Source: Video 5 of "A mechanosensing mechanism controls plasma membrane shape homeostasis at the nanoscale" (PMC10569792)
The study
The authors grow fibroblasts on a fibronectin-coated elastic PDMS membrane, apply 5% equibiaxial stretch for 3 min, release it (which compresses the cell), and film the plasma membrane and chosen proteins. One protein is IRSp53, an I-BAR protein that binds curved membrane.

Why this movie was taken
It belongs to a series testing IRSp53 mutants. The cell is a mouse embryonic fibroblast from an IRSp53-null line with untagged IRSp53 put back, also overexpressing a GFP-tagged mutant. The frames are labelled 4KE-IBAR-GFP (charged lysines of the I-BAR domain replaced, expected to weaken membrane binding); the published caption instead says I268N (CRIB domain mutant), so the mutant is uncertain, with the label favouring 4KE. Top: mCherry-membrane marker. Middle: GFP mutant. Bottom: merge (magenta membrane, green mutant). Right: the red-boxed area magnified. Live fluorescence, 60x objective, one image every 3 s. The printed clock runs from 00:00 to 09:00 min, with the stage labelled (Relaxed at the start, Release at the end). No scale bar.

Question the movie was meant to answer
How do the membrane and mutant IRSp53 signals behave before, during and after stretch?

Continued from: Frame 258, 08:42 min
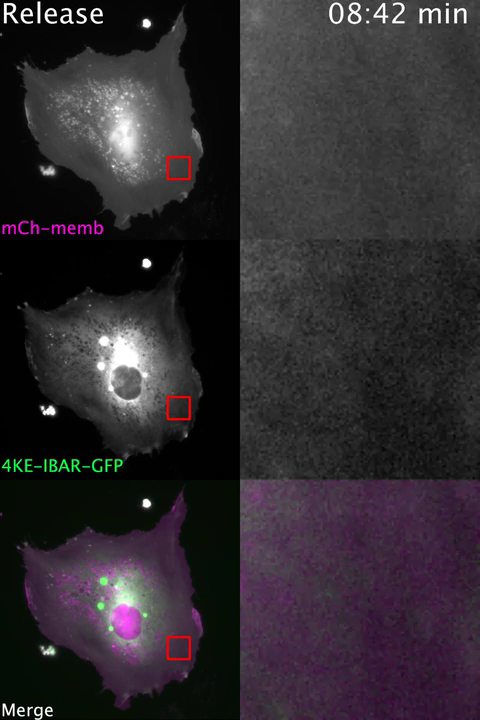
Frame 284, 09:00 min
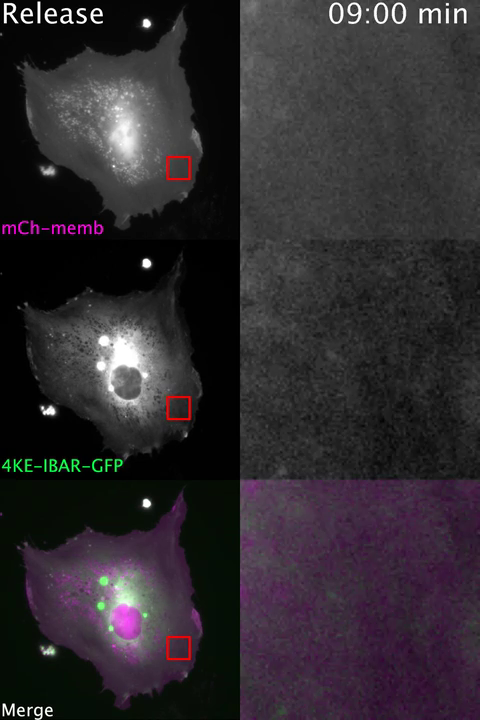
The fibroblast has settled back into a relaxed state, with its compression surplus no longer stored as folds on the flat surface. Membrane spots there, about three minutes after release, are as few as under stretch and slightly fewer than at rest. For these last 18 s the membrane in the magnified area stays even apart from one faint, mutant-free spot on the nuclear side, probably an endosome. The cell outline and the broad ruffles on the bulging and opposite margins hardly change.

The mutant is again arranged much as it was at rest. Most is cytosolic, but its brightest edge spots once more reach about 2.5 times the level of the adjoining cytoplasm, in the ruffles and at cell corners. Its edge recruitment was therefore only interrupted by the cycle. In the magnified area, one small mutant spot on the nuclear side stays in place without matching membrane signal. It could be a small aggregate or mutant held by cortical partners; it does not show binding to a fold.

Overall, the folds were transient and the mutant was enriched at several of them, so the mutation does not abolish that association. Untagged wild-type IRSp53, which could carry the mutant as a partner, limits what this cell can show about the I-BAR charges.

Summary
A fibroblast must match its plasma membrane to its substrate, flattening reserves under stretch and storing surplus on release. Until 02:00 this cell rested, with ruffled edges and one persistent membrane structure in the magnified area. The mutant was mainly cytosolic but also concentrated in bright spots along the margin. By 03:00 stretch had widened the interior by about 5% and 4% and the outline area by only 4%. Most edge ruffles and their mutant had vanished, and that structure had nearly gone, probably flattened. The last mutant-rich folds at the margin faded by 05:00.

At 06:00 release had compressed the cell to 4% below its resting area, and membrane spots dotted its surface, roughly 10 becoming 90 on flat regions, most probably small buds. The mutant was raised at several. Its apparent loss at 06:09 was mostly defocus, since spots returned by 06:12. The cell respread to its resting area by about 07:15, while folds disappeared individually: smaller ones by about 06:33, the strongest by about 07:45, and the last near 08:03, apart from faint spots at 08:27. Flattening is likeliest, but internalisation is possible. Ruffles returned from about 06:48 and on the opposite margin from 07:57. By 09:00 the flat membrane was nearly even and mutant again marked the edge.

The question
The movie answers this largely. The membrane response is clear: nearly smooth at rest, smoother under stretch (04:00), dotted with folds on release (06:00–06:15), then smooth again (09:00). The mutant is mostly cytosolic. It leaves the edge under stretch, gathers unevenly at folds on release, stays at the lower fold until about 07:36, and regains its resting edge level by 09:00. The 06:09 frame should not count as mutant loss. The mutant is most likely 4KE, because another movie of the series carries the I268N label and the captions appear shifted by one. Its association with folds is therefore not abolished. At release its signal at folds, relative to membrane, is no lower than that of wild type in the companion movie and well above that of the cell labelled I268N. That comparison rests on one cell each, few wild-type folds and different backgrounds. Untagged wild-type IRSp53, overexpression and cytosol filling buds still prevent a verdict on the I-BAR charges.

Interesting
Folds carry different amounts of mutant for their membrane signal; at 07:24 the lower fold carries more than the brighter fold nearer the edge. At the nearby ruffle, mutant rises only about a minute after membrane does. Folds and ruffles may differ in age, neck shape or actin content. Confidence is moderate, limited by focus and weak signal. Ratio imaging against cytosolic fluorescent protein, in cells lacking wild-type IRSp53, with an actin marker and electron microscopy, would test this.

Neighbouring folds disappear at different times over about two minutes, a duration close to the active, actin-dependent resorption reported in similar cells (PMC4490354). The asynchrony suggests local control, but the cell also respreads by about 4% during the first minute or so, which may use part of the surplus. I am fairly confident of both observations, less so of flattening. Tracking many folds while blocking actin assembly or endocytosis, with an extracellular dye quench to detect internalised buds, would separate mechanisms.

The cell restores its area and edge mutant but not its exact starting surface: the resting structure has not re-formed by 09:00, and ruffling concentrates on particular margins. The stretch cycle may reset reserves or redirect Rac activity. Confidence is low from one cell without an unstretched control; repeated cycles with Rac and membrane-tension sensors could test it.

